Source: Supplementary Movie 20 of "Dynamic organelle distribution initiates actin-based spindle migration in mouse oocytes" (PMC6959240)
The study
The authors ask how the actin nucleator FMN2 acts on the first meiotic (MI) spindle in mouse oocytes, combining FMN2 fragments, a mathematical model, live imaging and optogenetics.

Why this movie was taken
It is a control for the optogenetic experiment. The oocyte expresses miLID-EYFP-Sec61β, an ER membrane protein carrying a light-sensitive domain, and mCherry-mSSPB R73Q, its binding partner, here without the actin-nucleating FMN2-C fragment. 488 nm light on one spindle pole should bring mCherry to the ER there. Panels, left to right, inferred from the constructs: EYFP-Sec61β (yellow, ER), mCherry-mSSPB (red), transmitted light (grey). The ER marker outlines the spindle region. The magenta arrows, and which pole was lit, are not explained in the available text. Single oocyte, confocal; the clock runs from 00:00:00 to 02:01:30 (apparently h:min:s), about 30 s per frame, though the methods give 20 s. No scale bar visible. The movie was identified from file order and text, as the caption gives only its number.

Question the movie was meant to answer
When mCherry alone is recruited to one pole, does the spindle change position, and if so in which direction?

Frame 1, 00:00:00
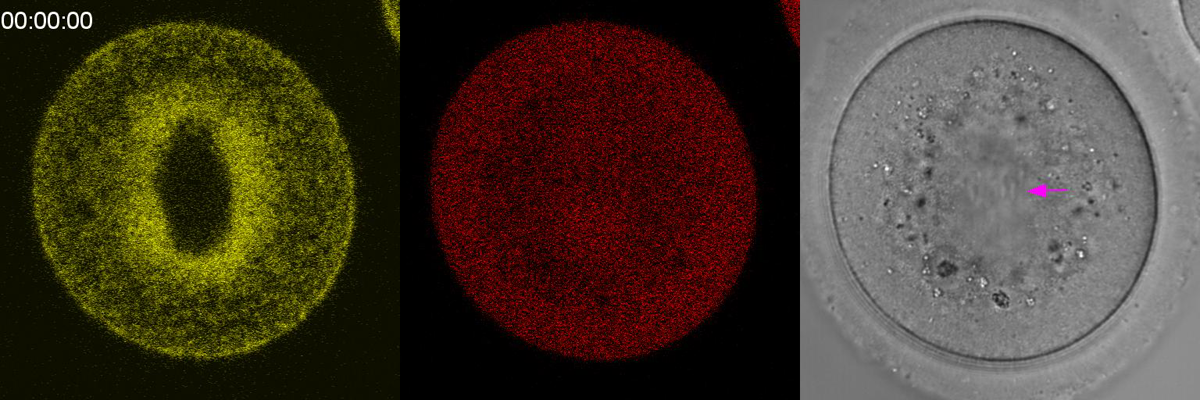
This is a mouse oocyte in meiosis I, whose spindle normally assembles near the centre and then moves, usually along its long axis, to the cortex, so that the division yields a large egg and a tiny polar body. Earlier work showed that this move needs actin filaments nucleated by FMN2, much of which sits on ER membranes around the spindle. The optogenetic system places proteins on that ER: blue light should expose the binding site on miLID-EYFP-Sec61β and capture mCherry-mSSPB. Here mCherry carries no FMN2 fragment, so the test is whether light, ER tethering or the oocyte's own machinery moves the spindle.

The oocyte is still in the pre-migration state. ER membranes are packed into a dense sheath around an elongated, ER-poor spindle region, which lies almost at the cell's centre with both poles well short of the cortex. Transmitted light shows the same zone free of the granules that ring it, and no polar body is visible in this plane. mCherry-mSSPB fills the cytoplasm and spindle region almost evenly, without enrichment on the ER sheath or at either pole, so it is apparently still soluble. The marker on the transmitted image points at the spindle's flank, near its midzone, perhaps as a position reference.

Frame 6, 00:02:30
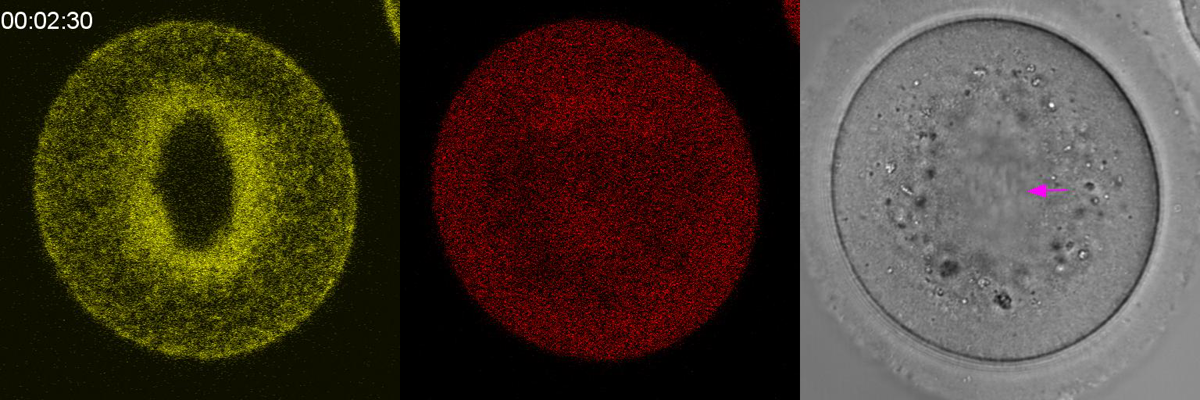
MCherry-mSSPB has begun to bind the ER at one spindle pole, the one facing away from the large granule clumps. Its signal there stays even with the cytoplasm, or slightly below it, through 00:02:00, then steps up within one 30-second frame to about 15 to 20% above the cytoplasm, in a broad cap with no counterpart at the opposite pole. This fits local 488 nm light uncaging the binding site on miLID-EYFP-Sec61β, since LOV-based switches respond within seconds and soluble mCherry can diffuse in to be captured. EYFP-Sec61β shows no comparable new accumulation, so local gathering of ER membrane is a less likely cause. One time point cannot yet show that the capture lasts.

The ER-poor spindle region sits about 2% of the oocyte's diameter closer to that pole's cortex than at 00:00:00. Most of this shift precedes capture, so the tether did not cause it; a small spindle movement, a tilt or a slight change in the optical section could each produce it. The two-minute baseline is too short to tell whether the spindle was already migrating.

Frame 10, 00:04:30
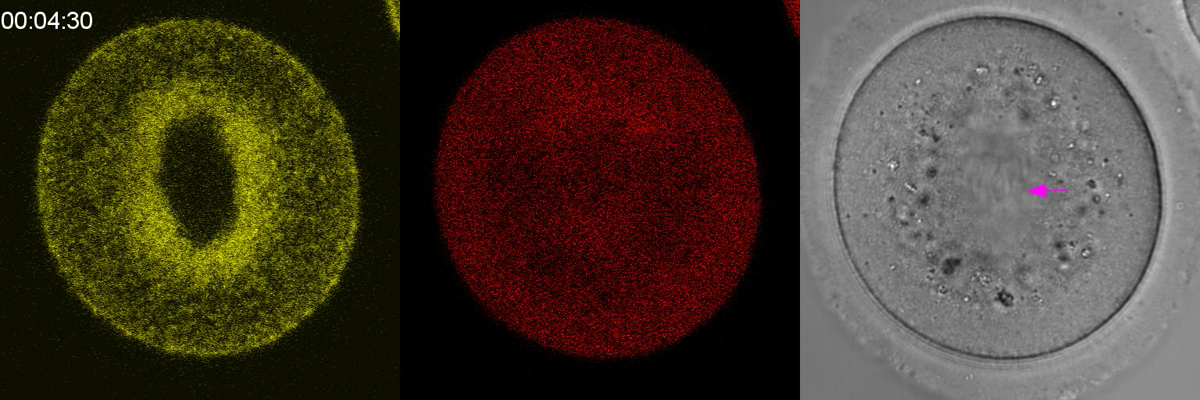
MCherry-mSSPB is now held on the ER at one spindle pole. The cap that appeared at 00:02:30 strengthens for about a minute and a half, reaching roughly 30% above the cytoplasm, and stays over the same pole to 00:04:30, with no equivalent at the opposite pole. Signal elsewhere in the cytoplasm falls by a few percent, as expected if the soluble pool supplies the cap. This supports local light-driven recruitment, still inferred because the lit area is not marked. Most mCherry remains spread through the cytoplasm, which fits the R73Q partner, generally described as a weaker binder that exchanges readily, so repeated light probably maintains a shifting bound pool. EYFP-Sec61β still shows no matching build-up, so the cap is unlikely to be gathered membrane.

The spindle shows no further displacement toward either pole's cortex. Its ER-poor region changes outline slightly, with one end blunter, and the small sideways shift is shared by the whole oocyte. Two minutes of tethering without FMN2-C therefore produces no visible displacement, though this is too short to exclude slow migration.

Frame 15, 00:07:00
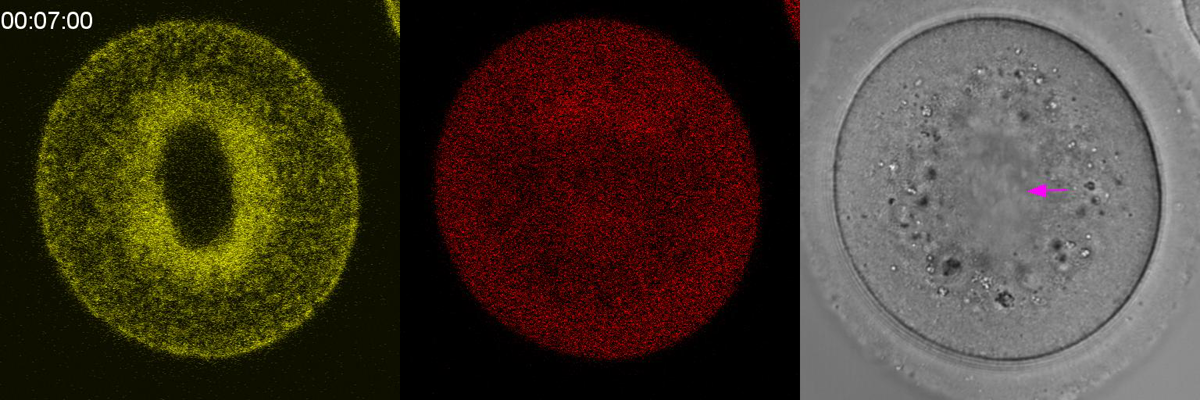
MCherry-mSSPB remains captured at the same spindle pole, at about the level reached by 00:04:30. Binding and release therefore seem to have come close to balance within a few minutes of the first capture. The bound pool forms an arch over the tip and the ER-rich shoulders beside it, fading toward the midzone, with no counterpart at the other pole. This pattern fits binding to lit miLID-EYFP-Sec61β better than general cytoplasmic accumulation.

The spindle makes no advance toward that pole. The ER boundary at the recruiting pole draws back from the cortex by about 2% of the oocyte's diameter between 00:04:30 and 00:07:00 and becomes smoother, while the opposite end holds its place. A one-ended change of this kind suggests ER filling in, or the spindle tilting or being cut at a slightly different depth, rather than the whole spindle being pushed. It also undoes most of the small early shift toward this pole. Small granules move individually without a shared drift. About four and a half minutes of tethering has so far produced no directed movement.

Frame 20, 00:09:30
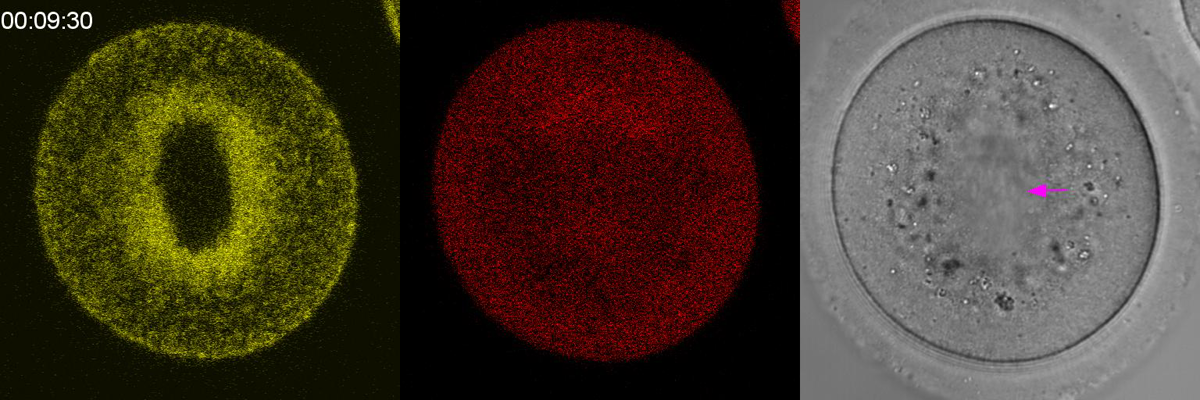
The spindle is still not advancing, although mCherry-mSSPB has now been held on the ER at one pole for about seven minutes. The enrichment over that pole persists in every frame and ends fairly abruptly near the spindle tip, while the opposite pole stays without a cap. That edge suggests the lit zone limits capture, with the weak binding letting mCherry go before much of it spreads along the membrane. The cap strengthens little, so binding and release may be near balance.

The ER-poor region moves back toward the recruiting pole by less than 1% of the oocyte's diameter and its axis holds, so the retreat seen at 00:07:00 was not the start of movement the other way. A small, shallow point in the ER boundary on the midzone flank opposite the marker, faintly present since the first minutes, is clear from 00:09:00. A chromosome at the edge of the metaphase plate may be pressing on the sheath there, or the membrane may simply be uneven. Granules shift individually, without streaming that could carry the spindle.

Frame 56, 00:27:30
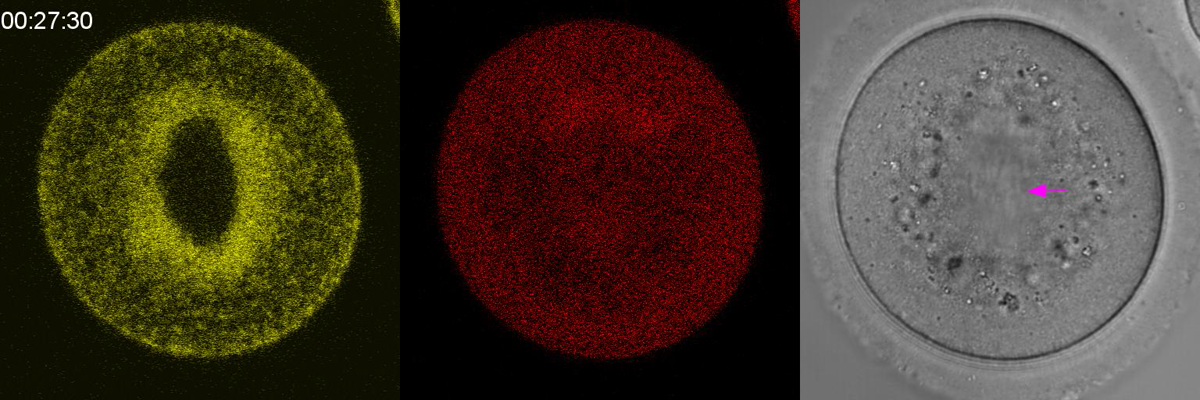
The spindle has made almost no net progress after about 25 minutes of mCherry-mSSPB capture at one pole, so ER tethering alone produces no clear migration yet. Its ER-poor region swings toward the recruiting pole and back by 2 to 3% of the oocyte's diameter roughly every nine minutes. The zona and the whole field shift with the same period, so these swings probably reflect the optical section cutting a slightly tilted spindle at changing depths. Averaged over a cycle, the net advance since 00:09:30 is under 0.5%.

mCherry-mSSPB still caps the same pole, about 35 to 40% above the cytoplasm, while the opposite pole has no cap. Such lasting asymmetry, without matching EYFP-Sec61β accumulation, suggests that repeated light keeps renewing a modest bound pool. Outside the cap, averaging neighbouring frames reveals a row of small gaps in the soluble mCherry across the midzone, almost certainly chromosomes aligned at metaphase. The shallow point in the ER boundary lies at one end of this row, so an edge chromosome probably shapes the sheath there. No anaphase elongation or polar body is visible.

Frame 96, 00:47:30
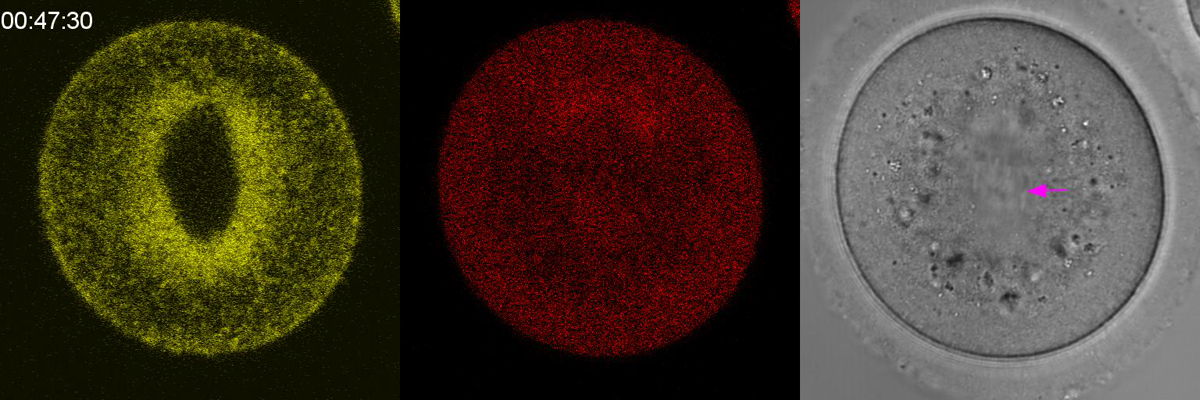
The spindle is beginning to creep toward the recruiting pole after about 45 minutes of mCherry-mSSPB capture. Beneath the regular nine-minute swing shared with the whole field, its cycle-averaged position has moved about 1.5% of the oocyte's diameter since 00:27:30. The row of mCherry-excluding gaps that marks the chromosomes shifts the same way, which favours movement of the spindle over remodelling of the sheath alone. Native FMN2 and actin may drive this slow drift, though neither is labelled.

The ER boundary at the recruiting pole becomes ragged. Narrow ER-poor clefts enter the sheath from about 00:39:00 to 00:45:00, changing place, and the end is pointed by 00:47:30, while the opposite end stays comparatively smooth. Microtubules from that pole may be parting the membranes, or repeated light may be altering the ER; bleaching of EYFP alone should give smoother dimming.

mCherry stays concentrated over the pole, and the marker-side shoulder has become the stronger of the two. The midzone point recurs beside the chromosome row, favouring a lasting structure.

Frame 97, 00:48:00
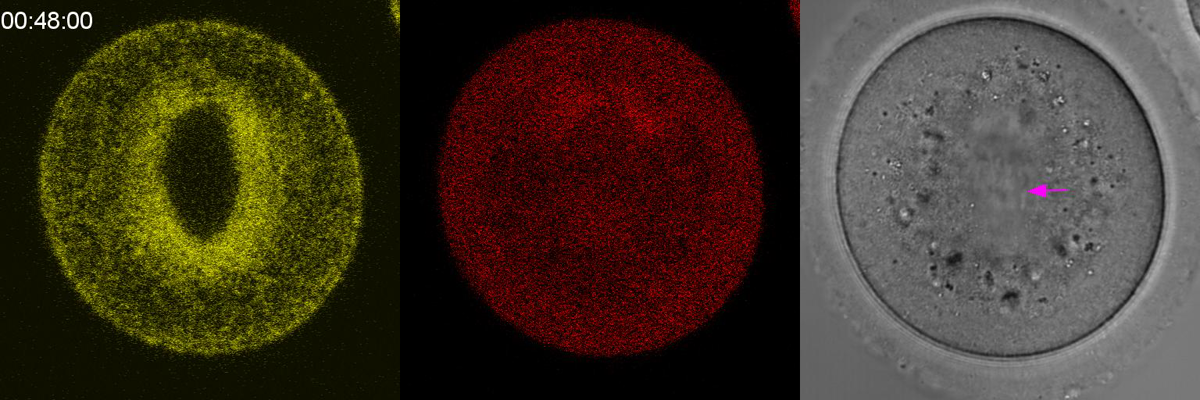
The spindle holds its position over these 30 seconds. The ER-poor region shifts by no more than about half a percent of the oocyte's diameter, its axis is unchanged, and the neighbouring granules barely move, so no transport step is visible. A single interval this short could not reveal the slow creep seen over the preceding twenty minutes.

The ER at the recruiting pole now appears closed around the spindle tip: the pointed end seen at 00:47:30 is blunter and smoother. The point was therefore brief, either a fluctuation of the sheath or a cleft leaving the optical section, and it should not be read as the spindle advancing. It also argues against lasting light damage to the membranes there, while still allowing microtubules to part the ER briefly.

mCherry-mSSPB is captured at the same level as in the previous frame, stronger on the marker-side shoulder than on the other, and the opposite pole remains uncapped. The bound pool is steady on this timescale.

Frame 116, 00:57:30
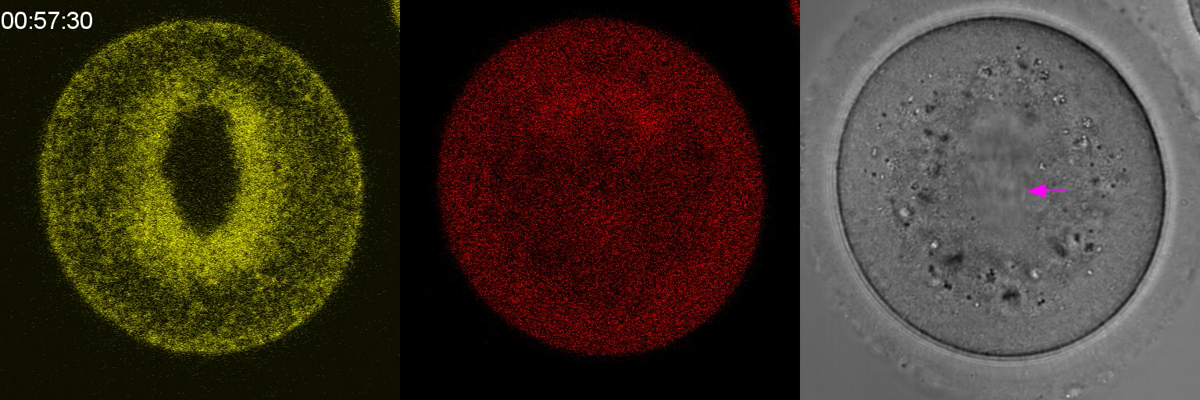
The spindle continues to creep toward the recruiting pole, by about 1% of the oocyte's diameter over nine and a half minutes. This drift hides beneath a larger swing: the ER-poor region dips toward the unlit pole around 00:53:00 to 00:54:30, then returns. The dip belongs to the roughly nine-minute cycle shared by the zona and the whole field, so it is probably a change in optical section and not the spindle reversing. Both extremes of this swing lie slightly nearer the recruiting pole than those of the previous one, which supports slow drift.

The ER stays more changeable at the recruiting pole: the boundary is notched at 00:53:00 and ends broad and blunt, while the opposite end keeps its taper. EYFP-Sec61β also looks thinner and dimmer over the recruiting pole by 00:57:30, perhaps from local bleaching or membrane redistribution. The midzone point persists beside the chromosomes on the flank opposite the marker.

mCherry still caps only one pole and is steadily stronger on the marker-side shoulder; its small frame-to-frame differences are close to the noise.

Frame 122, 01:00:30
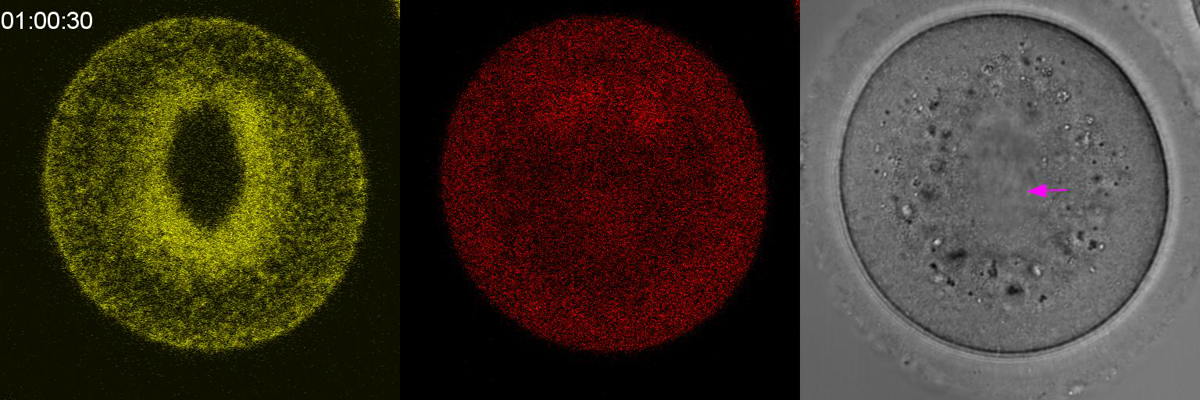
The spindle makes no visible step in these three minutes: both ends of its ER-poor region keep their distance from the cortex to within about 1% of the oocyte's diameter, once the shift of the whole oocyte is discounted, and the surrounding granules show no directed flow. Its slow creep toward the recruiting pole is too small to resolve over this interval.

The ER sheath around it does reshape slightly. The midzone flank on the marker's side bulges at 01:00:00 and 01:00:30, opposite the long-standing point, so the ER-poor region becomes more lozenge-shaped. A spindle widest at its equator, with chromosomes aligned there, could mould the sheath this way, but a slightly different optical section would look similar.

At the recruiting pole, a narrow ER-poor cleft beyond the tip is visible through 01:00:00 and is less distinct at 01:00:30. Membranes there may be parting and refilling, or the section may be passing in and out of a longer-lived cleft. mCherry-mSSPB stays on the same two shoulders, stronger on the marker's side, so tethering continues.

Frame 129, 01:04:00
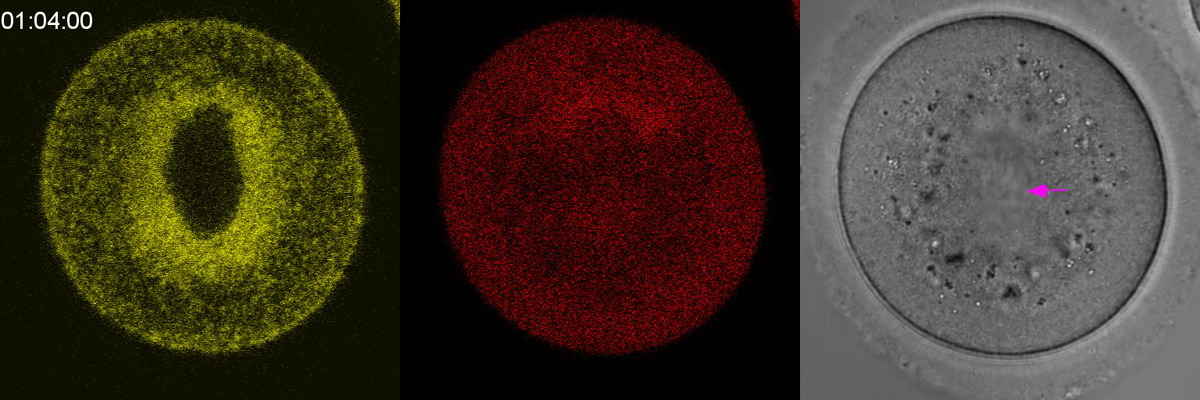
The spindle takes no step toward the recruiting pole. The end of its ER-poor region there stays put while the unlit end extends away from it by about 1.5% of the oocyte's diameter, and the granules show no shared flow. This is the returning half of the roughly nine-minute swing shared with the whole field, so it is probably a change in optical section and does not cancel the slow creep.

The sheath changes shape at both ends. The membranes at the unlit pole go from tapered to rounded by 01:02:00 to 01:04:00, so that end is not constant either. The recruiting end becomes lopsided, with a corner on the marker's side from 01:03:00. The midzone bulge on that flank flattens, so the lozenge outline was transient and is weak evidence for chromosomes moulding the sheath on that side. A different section through a tilted spindle could explain all of this, as could ER rearrangement.

mCherry-mSSPB still caps only the one pole and stays stronger on the marker-side shoulder, at a nearly constant level.

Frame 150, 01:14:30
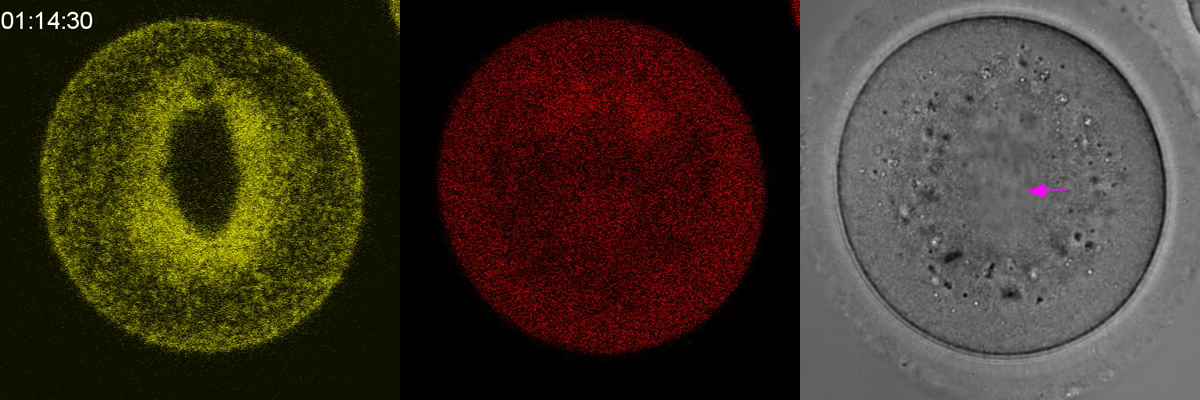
The spindle gains about 0.5% of the oocyte's diameter toward the recruiting pole over ten minutes, judged from cycle-averaged position. Within the interval its ER-poor region swings forward by about 2% by 01:08:00 and back by 01:13:00, in step with the shift of the whole field, so the two end frames look nearly alike. The unlit end tapers again for most of the interval, and granules show no shared drift.

The ER at the recruiting pole keeps changing. A cleft opens outward from the spindle tip by 01:07:30 to 01:09:00, then membrane appears across its base by 01:11:00. By 01:14:30 this leaves a small ER-poor pocket beyond the tip, enclosed by a thin arch of ER. Microtubules from the pole may have parted the membranes, a vesicle may occupy the pocket, or a shifted optical section may be cutting the same cleft crosswise; neither microtubules nor vesicles are labelled.

mCherry is strongest on the marker-side shoulder early in the interval and slightly weaker by 01:14:30, but stays well above the cytoplasm. The midzone point persists on the opposite flank.

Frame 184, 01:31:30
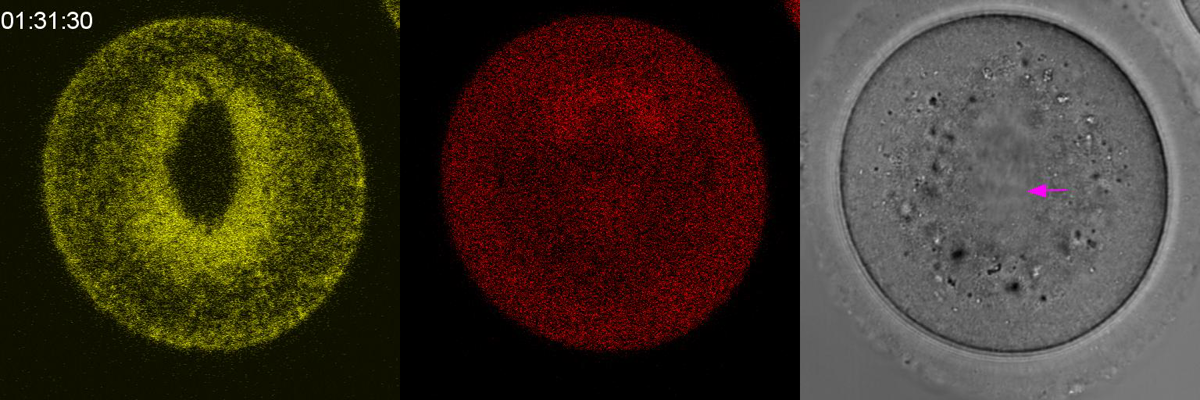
The spindle is migrating slowly toward the recruiting pole. Between 01:14:30 and 01:31:30 both ends of its ER-poor region move that way by roughly 2% of the oocyte's diameter, and the cycle-averaged position advances by about 1.5%. The row of mCherry-excluding chromosomes moves with it, so the sheath alone is not responsible. Granules rearrange individually, without a visible stream carrying them. No anaphase elongation or polar body is visible.

The ER beyond the recruiting pole keeps opening and closing. The enclosed pocket of 01:14:30 is lost as a distinct space by 01:22:00. A pointed cleft continuous with the spindle region then stands out from 01:24:30 to 01:28:00, narrowing to a thin, curved slit by 01:30:30. This makes a stable organelle in the pocket less likely; membranes parted around polar microtubules fit better, though part of the change may come from the shifting section. The midzone point is sharper from 01:24:30, at the end of the chromosome row.

mCherry remains on the two shoulders, stronger on the marker's side, then more evenly arched over the tip. Capture stays close to its earlier level.

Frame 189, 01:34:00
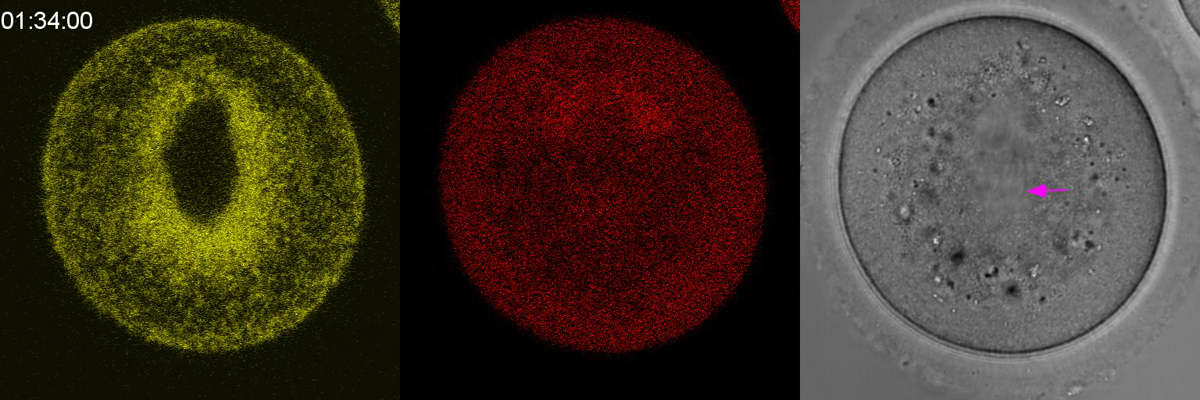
The spindle's ER-poor region shifts about 1% of the oocyte's diameter toward the recruiting pole in these two and a half minutes. This is the forward half of the swing shared with the whole field, so most of it is probably a change in optical section. At the unlit pole the ER closes in, and the end goes from pointed to blunt and draws back slightly, while the recruiting end moves less. Granules show no shared flow.

The slit beyond the recruiting pole becomes indistinct by 01:34:00, as membranes close over it or it leaves the section. mCherry-mSSPB still covers both shoulders, so the tether is engaged.

The spindle is now clearly off centre: the ER-poor region, its midzone point and the chromosome row all lie toward the recruiting pole, about 5% of the oocyte's diameter from their cycle-averaged position in the first half-hour. The agreement of chromosomes with sheath makes sheath asymmetry alone an unlikely explanation. Native FMN2 and actin could drive the creep, and the cortex is still far away.

